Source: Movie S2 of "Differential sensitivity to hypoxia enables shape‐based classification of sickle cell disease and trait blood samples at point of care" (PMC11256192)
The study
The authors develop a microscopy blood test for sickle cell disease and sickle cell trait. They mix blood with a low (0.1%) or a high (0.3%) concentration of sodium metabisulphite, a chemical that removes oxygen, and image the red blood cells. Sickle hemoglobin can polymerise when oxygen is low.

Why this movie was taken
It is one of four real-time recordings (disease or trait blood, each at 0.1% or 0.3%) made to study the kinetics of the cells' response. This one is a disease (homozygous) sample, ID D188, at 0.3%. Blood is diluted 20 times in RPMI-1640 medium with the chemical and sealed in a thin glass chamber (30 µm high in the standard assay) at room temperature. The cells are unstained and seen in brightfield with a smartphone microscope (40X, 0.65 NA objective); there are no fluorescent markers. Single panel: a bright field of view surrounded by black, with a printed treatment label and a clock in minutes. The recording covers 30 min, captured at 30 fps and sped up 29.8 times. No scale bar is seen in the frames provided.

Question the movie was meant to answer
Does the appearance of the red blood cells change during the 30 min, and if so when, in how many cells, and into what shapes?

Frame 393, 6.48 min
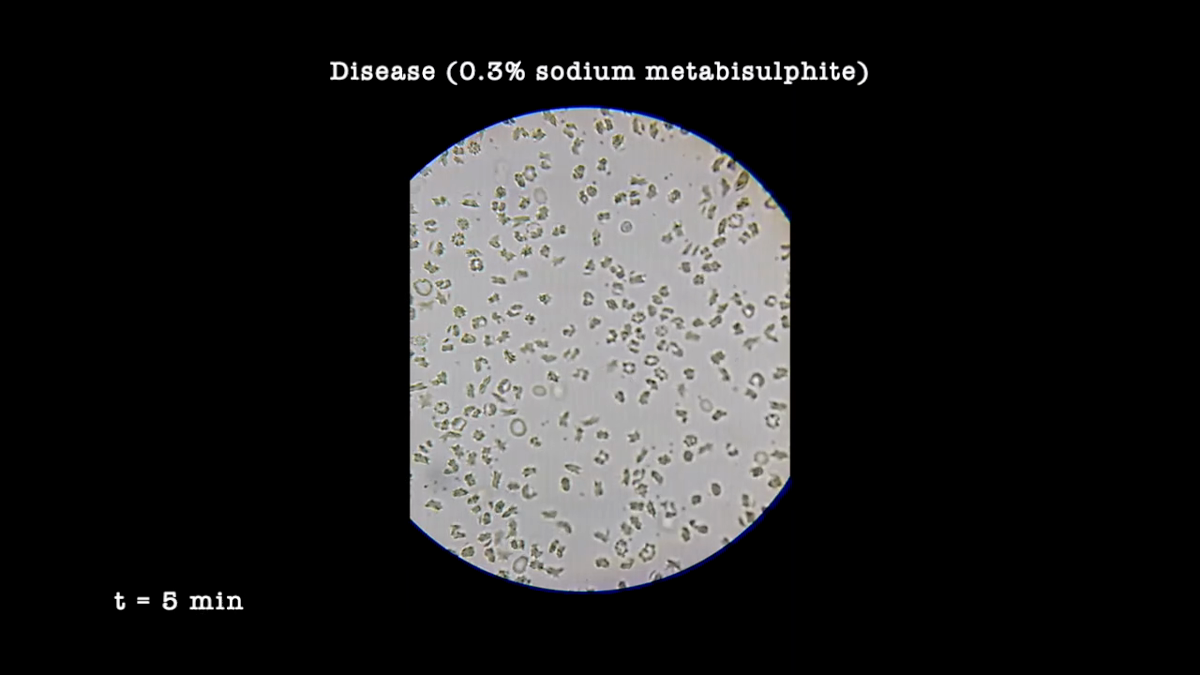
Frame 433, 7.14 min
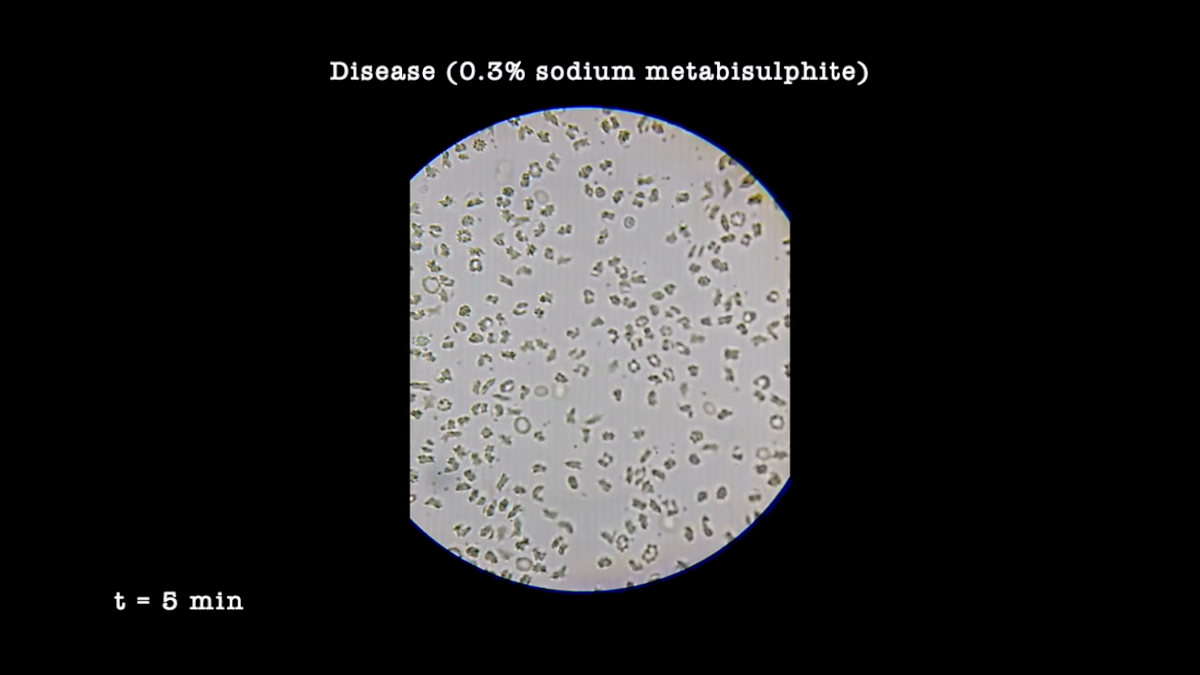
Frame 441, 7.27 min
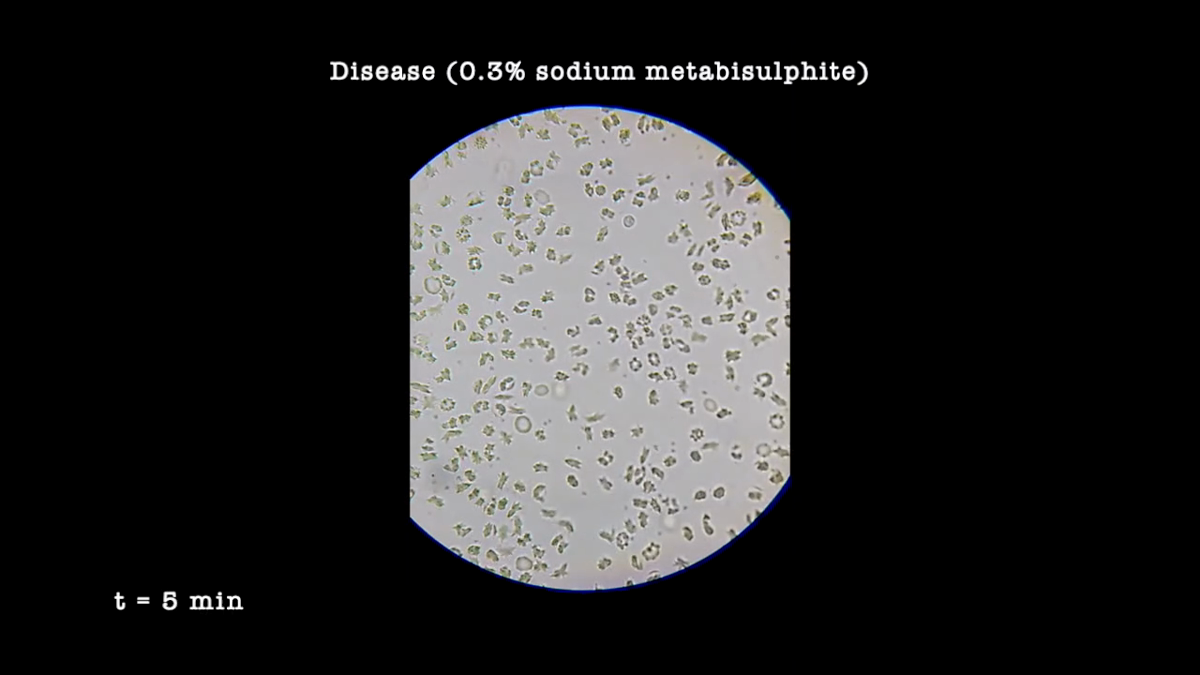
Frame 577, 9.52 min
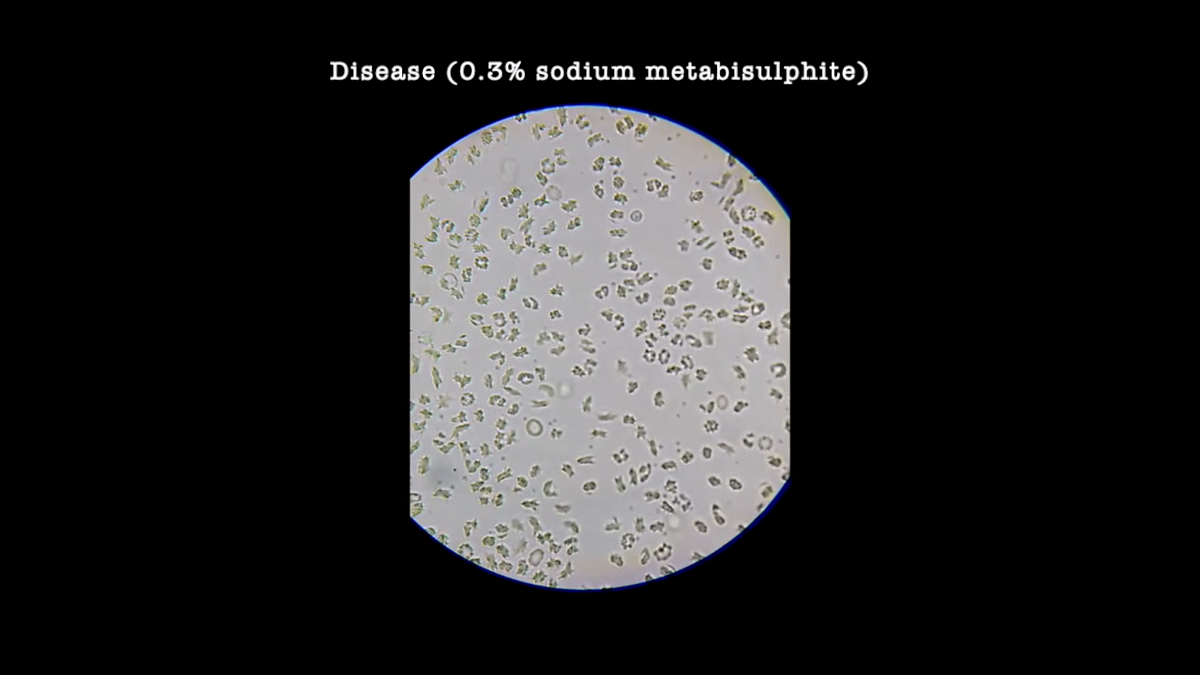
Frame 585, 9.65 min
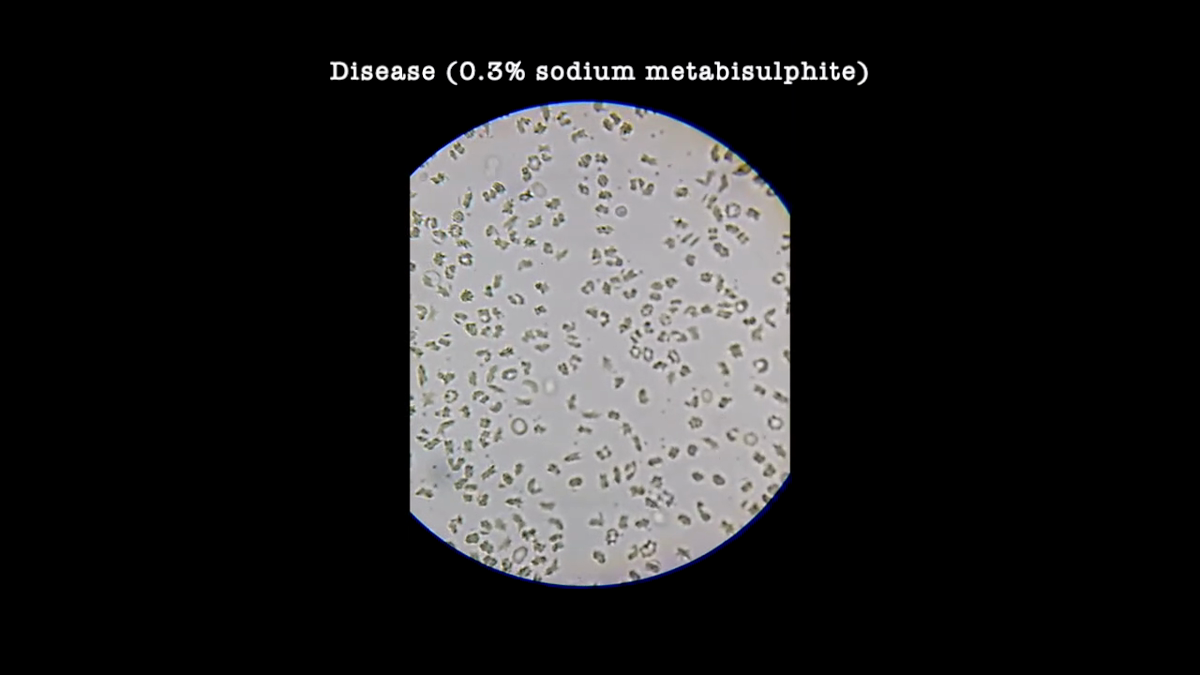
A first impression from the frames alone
A few pale red cells stay smooth through 30 min while nearly all neighbours deform. Seen: at least three smooth cells persist in the medium shared with deformed cells. The large ring and the lower oval seem to carry about as much total tint as neighbours, spread wider, while the other oval carries less. Known: fetal hemoglobin and low hemoglobin concentration strongly slow polymerisation. Inference: these may be cells rich in fetal hemoglobin, dilute cells, transfused cells, or (for the fainter oval) a partly lysed cell. They are a natural internal control and could confuse a shape-based diagnosis.

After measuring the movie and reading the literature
A few sickle-disease red cells stay unsickled
In oxygen-starved blood from one person with sickle cell disease, 4 of 8 late-looking pale red cells that I followed kept a mostly smooth round or oval outline from about 2 to 30 minutes while nearly all others deformed, but the source paper already counts unsickled cells and this movie cannot show why they resist.

Deoxygenated hemoglobin S polymerises and deforms red cells after a delay that depends steeply on its concentration. The reader saw smooth pale cells that seem to escape this in disease blood at 0.3% metabisulphite.

What cannot be shown comes first. Hemoglobin type, cell volume and hidden polymer cannot be measured in this unstained movie, so the cause is untested. Nor can cells be followed from 0 min: the fields at frames 133 and 137 do not match.

The cells are real. Of eight round or oval red cells picked by eye and followed, four stayed mostly smooth from 2.2 to 30 min, including all three the reader named; one crenated ring stayed a ring; three changed, two into crescents at about 8 and 13 min and one large ring apparently crumpling at about 9 min. C and D are not perfectly smooth. At the end about 4-5 of some 184 objects are smooth red cells. A ninth, small grey disc is probably not a red cell.

They differ in tint. The large ring has about normal tint on a footprint 1.6 times that of smooth cells at the same time. The lower oval appears similar but is poorly segmented. The pale oval carries about half; the pale disc is less clear. Two other pale cells deformed, so paleness does not protect by itself.

The same donor at 0.1% keeps more smooth cells, roughly 18-20 of 227. I followed 63 smooth cells there: 8 were scored smooth at 26.5 min, 5 of them cleanly. These were no paler or darker than the rest (p = 0.35 and 0.97) and only marginally wider (p = 0.06). This does not establish dilution. The flat count after 11.6 min fits a resistant subset, while the lower fraction at 0.3% fits a graded threshold; with one slide per dose I cannot decide.

The best explanation remains the known spread in hemoglobin concentration and fetal hemoglobin between cells, about 70% as a family. Recent transfusion is excluded by enrolment. Partial hemoglobin loss is plausible for the palest cell.

The source paper already defines and plots unsickled disease cells at both doses (Figs 2d, 3), and its roundness curve keeps a small round tail at 0.3% (Fig 4b). Published work covers the principle through concentration (PMC7334536) and single-cell fetal hemoglobin (PMC10511721). What is left is the time record of a few cells in one donor. Side note: the file captioned Movie S4, trait 0.3%, carries a burned-in 0.1% label.

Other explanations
1. F cells rich in fetal hemoglobin: possible, about 35% for A, C and the 0.1% stayers (overlaps the best explanation). No stain; the supplement's 2% HbF is a general figure, not for D188.
2. Transfused HbA cells: about 5%. For: a flat plateau at 0.1%. Against: enrolment excludes transfusion within 3 months, and the fraction differs between doses.
3. Partly lysed or low-hemoglobin cells: about 50% for B, about 35% for D, whose blue-minus-red signal is nearer normal. Against paleness as a sufficient cause: F and H were pale too and deformed.
4. Non-red cell: about 75% for E; not counted among the holdouts.
5. Polymer inside a smooth outline: about 10%; needs polarised light, untested.
6. Tracking, focus or splice artefact: under 3% for A-D after 2.2 min; they persist through refocusing and the shifts at frames 577-581 and 901-909.

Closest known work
PMC11256192 (source, opened): nearest for the observation; same assay, counts unsickled disease cells at both doses. Left over: following a few of them in time.
PMC7334536 (opened): nearest for the explanation; broad hemoglobin concentration distribution in SS cells, reticulocytes lowest, sickling time very sensitive to concentration, fraction sickled against time. Differs: gas deoxygenation, measured cells from patients on hydroxyurea, population curves.
PMC10511721 (opened): single-cell HbF, HbS and polymer; high-HbF cells protected. Differs: treated patients, composition measured.
PMC11008125 (keyword passages only): video shape classification of sickled and nonsickled cells; no account of holdouts in those passages.
PMC5367819 (abstract only): models hypoxia-affected and unaffected cells.

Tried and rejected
Tracker without global shift lost cells at frames 133-137 and 577-581; replaced. Following cells to 0 min failed because the fields do not match. Automatic smooth scoring at the end of the 0.3% movie is mostly false positives. Backward size comparison at 0.1% was spoilt by merged segments: only about 9 of 27 were usable and some were not smooth, so my earlier statement that those holdouts are of ordinary size is withdrawn and replaced by the forward fate test. My earlier idea that pale cells convert last into crescents is dropped: n = 2, one of them bumpy, and B is as pale but did not convert. The fate test's automatic classes include overlaps and track swaps onto neighbours, for example a smooth cell beside an elongated one.

